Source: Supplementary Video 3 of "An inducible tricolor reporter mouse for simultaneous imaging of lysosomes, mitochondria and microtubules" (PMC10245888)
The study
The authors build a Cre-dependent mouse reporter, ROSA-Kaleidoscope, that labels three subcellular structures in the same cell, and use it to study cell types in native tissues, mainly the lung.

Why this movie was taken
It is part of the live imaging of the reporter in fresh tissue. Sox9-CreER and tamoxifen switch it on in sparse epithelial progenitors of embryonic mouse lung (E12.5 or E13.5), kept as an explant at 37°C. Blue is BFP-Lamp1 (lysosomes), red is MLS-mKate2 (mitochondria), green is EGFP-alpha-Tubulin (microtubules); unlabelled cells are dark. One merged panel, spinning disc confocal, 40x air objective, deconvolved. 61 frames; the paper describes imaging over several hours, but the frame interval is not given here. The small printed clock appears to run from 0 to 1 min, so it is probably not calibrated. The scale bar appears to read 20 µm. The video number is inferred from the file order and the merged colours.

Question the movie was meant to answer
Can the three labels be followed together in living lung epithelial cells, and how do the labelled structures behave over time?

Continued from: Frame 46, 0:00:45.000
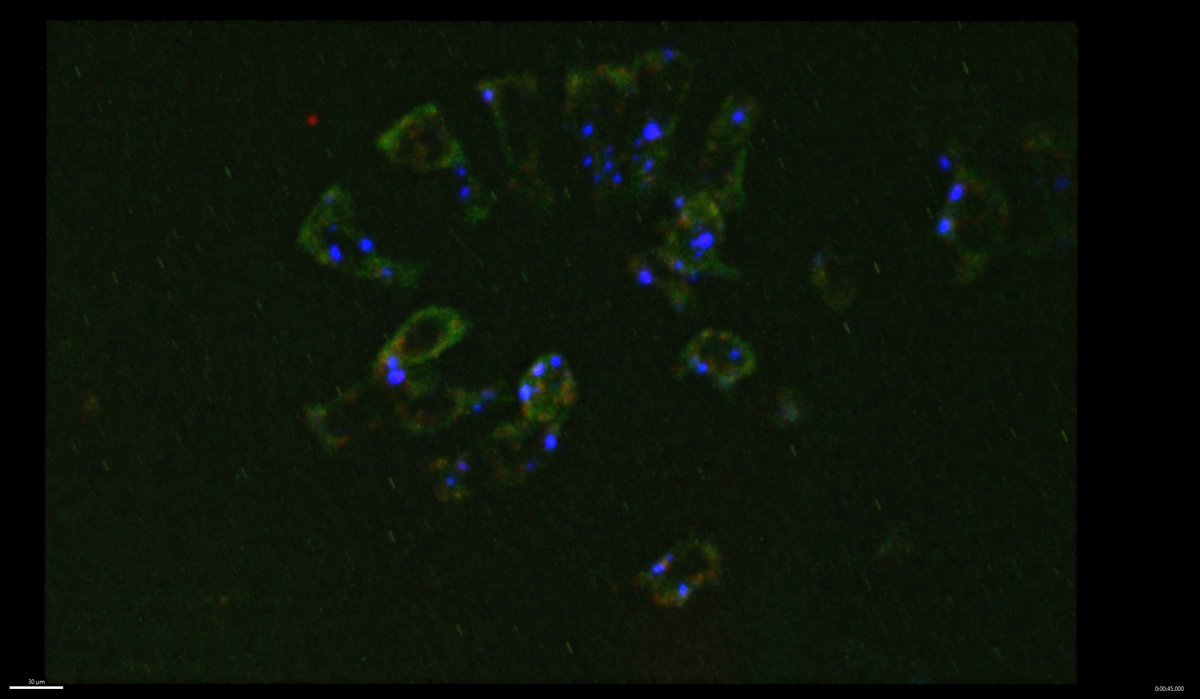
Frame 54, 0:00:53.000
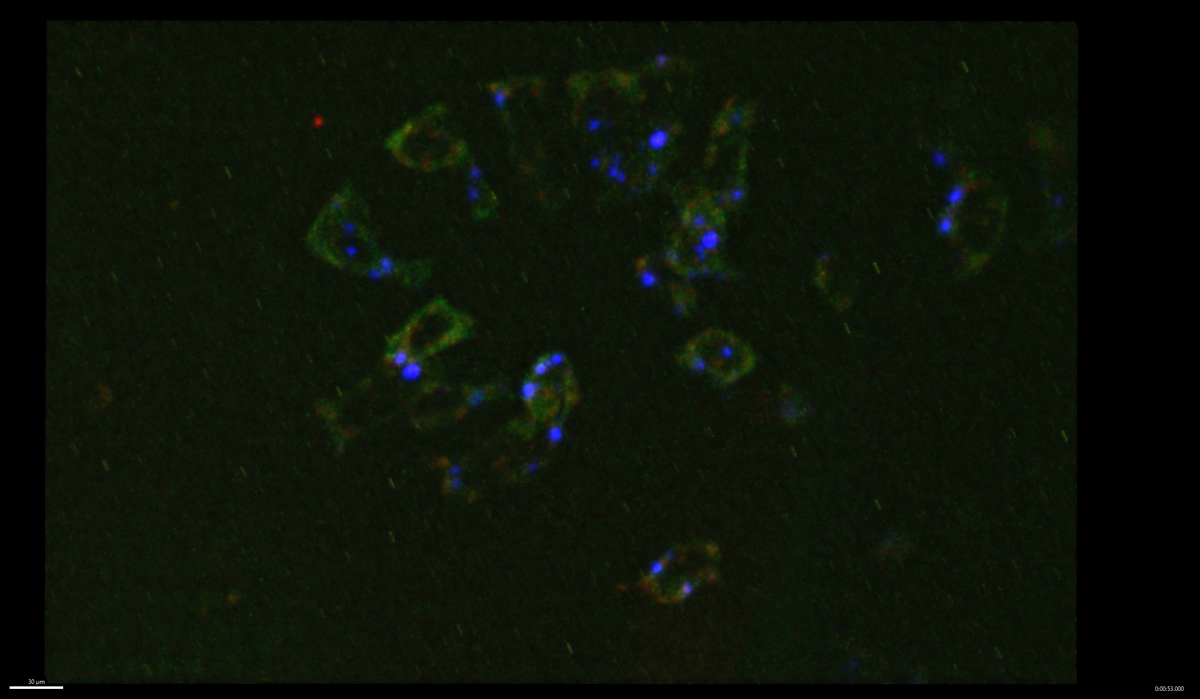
The progenitors now give the clearest case of a lysosome crossing most of a cell. In the slender arc cell outside the star-shaped one, the Lamp1 body parked at the outer end starts slowly inward, jumps ahead, pauses, then reaches the inner end along one side. Intermediate positions make directed motor transport more likely than a new lysosome entering focus, though neither motors nor single tracks are resolved. A dim body now lies at the outer end, so lysosomal polarity looks like a balance of traffic rather than fixed anchoring.

In the leftmost cell, another body moves to the base of the inward process and pairs with a dimmer one. The two in the curved arc cell's process stay queued, the leader running a little ahead and back.

The star-shaped cell's lobed mass resolves into a main body with smaller ones beside it, so clustering now explains it better than complete fusion. The pair at the oval cell's neck changes orientation but stays distinct.

Mitochondria do not follow the slender cell's lysosome, but in the isolated bottom cell more of the mKate2 signal now gathers at the neck, probably a local relocation of its own. No spindle forms.

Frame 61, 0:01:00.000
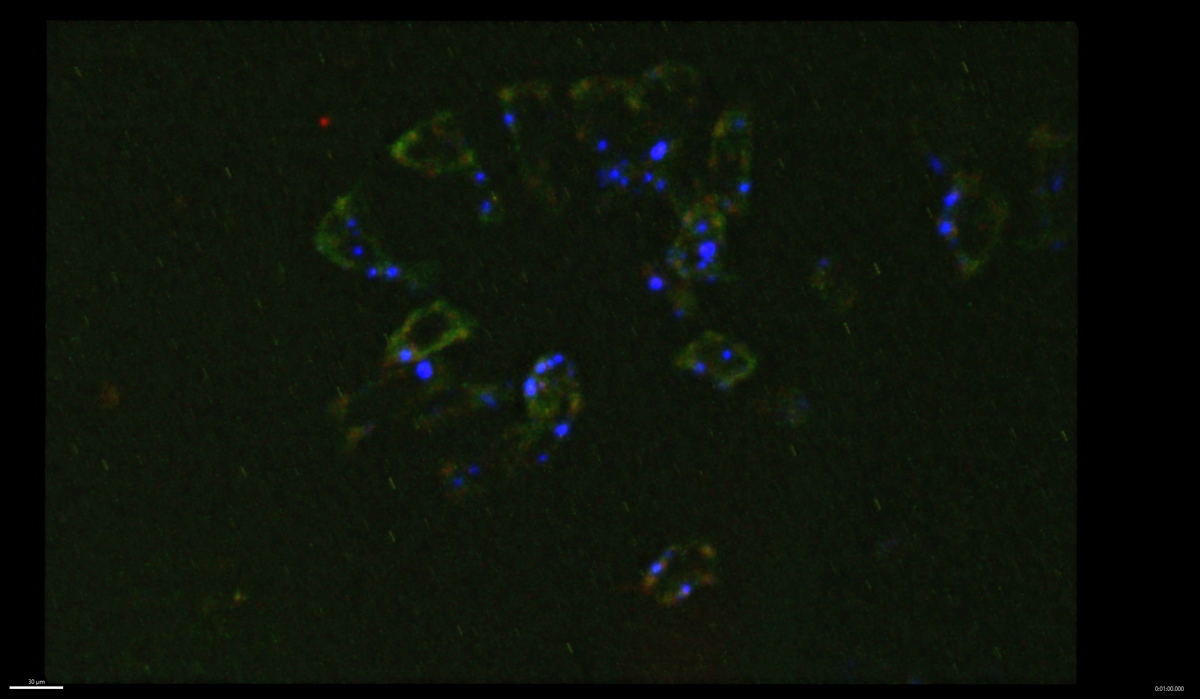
The progenitors end the movie with lysosomes still touching and parting, which further favours transient contact over fusion. In the leftmost cell, the Lamp1 pair at the base of the inward process draws into one elongated mass, then resolves into two separate bodies. The long-paired bodies at the oval cell's neck open a gap as the larger one continues its slow, steady travel past the smaller, so they never fused. In the curved arc cell, the leading body in the process shifts back and forth relative to its follower. Such reversals would fit opposing dynein and kinesin activity, which moves lysosomes both ways in other cells (PMC9452499), though neither motor is seen.

Transport also restarts in the arc cell beside the broad area: a lysosome long parked at its outer corner moves inward along the cell edge late in the interval, further than the slight tissue drift.

Over the whole movie, lysosome movement fell sharply within the first quarter and then continued as isolated runs. Mitochondria left some inner tips early and kept remodelling around the nuclei. Tubulin still outlines most cells but has bleached to about a third, with the rectangular and lowest cells nearly lost, and no spindle appeared. The three systems can therefore be followed together, but microtubule dependence remains inferred, and without a calibrated clock no speeds can be given.

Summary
Sox9-lineage progenitors keep an extended, microtubule-rich architecture while repositioning lysosomes within it. Motors probably drive this along microtubules, as in other cells (PMC9452499), but neither motors nor single tracks are resolved. Movement is greatest at the start: more than half of the brightest Lamp1 bodies shift clearly per time point up to 0:03, about a quarter by 0:13, and roughly one in eight from then on. From 0:00 to 0:07, scattered bodies gathered into fewer, larger ones, notably in the star-shaped and compact cells. By 0:13 to 0:21, some clusters had separated, and a lysosome appeared in the curved arc cell's inward process and paused. From 0:29 to 0:45, isolated lysosomes advanced along several processes in steps, and two queued in the curved cell. By 0:53, a lysosome in a slender arc cell had crossed from the outer to the inner end. By 1:00, a large body travelling slowly through the central cluster had passed the one at the oval cell's neck without fusing. Mitochondria stay mostly around the dark, probably nuclear, regions but are not still: patches in two inner processes thin out by 0:13, and the perinuclear pattern keeps changing. No spindle appeared. EGFP-tubulin fades steadily from the start to about a third, and mKate2 falls similarly in most cells, mainly by bleaching; the rectangular and lowest cells lose more tubulin, probably through a shift of focus. This is not evidence of microtubule or mitochondrial loss.

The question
The movie answers it partly. All three labels can be distinguished within single living cells, most clearly from 0:00 to 0:07. Lysosomal behaviour is clear: they move in runs and pauses, cluster, separate and redistribute, as the curved arc cell (0:07, 0:21, 0:45) and the slender cell (0:45 versus 1:00) show. Mitochondria make no comparable long runs, but their network remodels throughout; the weakening signal makes late changes less certain. Tubulin reports cell outlines and rough organisation, not individual microtubule dynamics. The movie therefore shows simultaneous labelling and organelle movement well, but cannot establish that lysosomes ride microtubules. With the clock uncalibrated, it gives no speeds.

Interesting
1. Lysosome movement drops about fourfold over the first quarter, while the mitochondrial pattern steadies only slightly and the tubulin pattern is equally stable throughout that quarter. The cells may be settling after mounting, or light exposure may suppress transport; an uneven frame interval is also possible. Confidence is high for the drop, low for its cause. Test with recorded intervals, lower light doses and a delayed start.

2. Lysosomes in several arc cells shift inward (0:00 versus 1:00), most clearly in the leftmost, where the centre of the Lamp1 signal moves from near the outer end to about midway while that of tubulin stays almost put. Mitochondria do not follow and leave one neighbouring inner tip. This could be net transport toward the apical side if the arc encloses a lumen. Confidence is moderate for the shift, low for its polarity; focal drift could contribute. Test with 3D tracking, apical and basal markers, and dynein inhibition.

3. Lysosomes touch and separate without lasting fusion, as at the oval cell's neck (0:45 to 1:00). Within a cell this could be tethering or a transient kissing fusion, as described between late endosomes and lysosomes (PMC5026700), but this pair may span two cells. Confidence is high for separation, low for exchange. Test with a membrane marker and photoactivatable lysosomal cargo.

4. No spindle or mitotic rounding is evident, although these progenitors normally divide. The movie may be short relative to the cell cycle, light and culture may slow cycling, or divisions at the apical surface, where pseudostratified epithelia divide (PMC8570695), may lie outside the plane. Confidence is moderate that no division occurred in the imaged plane, low for the cause. Test with recorded intervals, EdU, and phospho-histone H3 in imaged and unimaged explants.

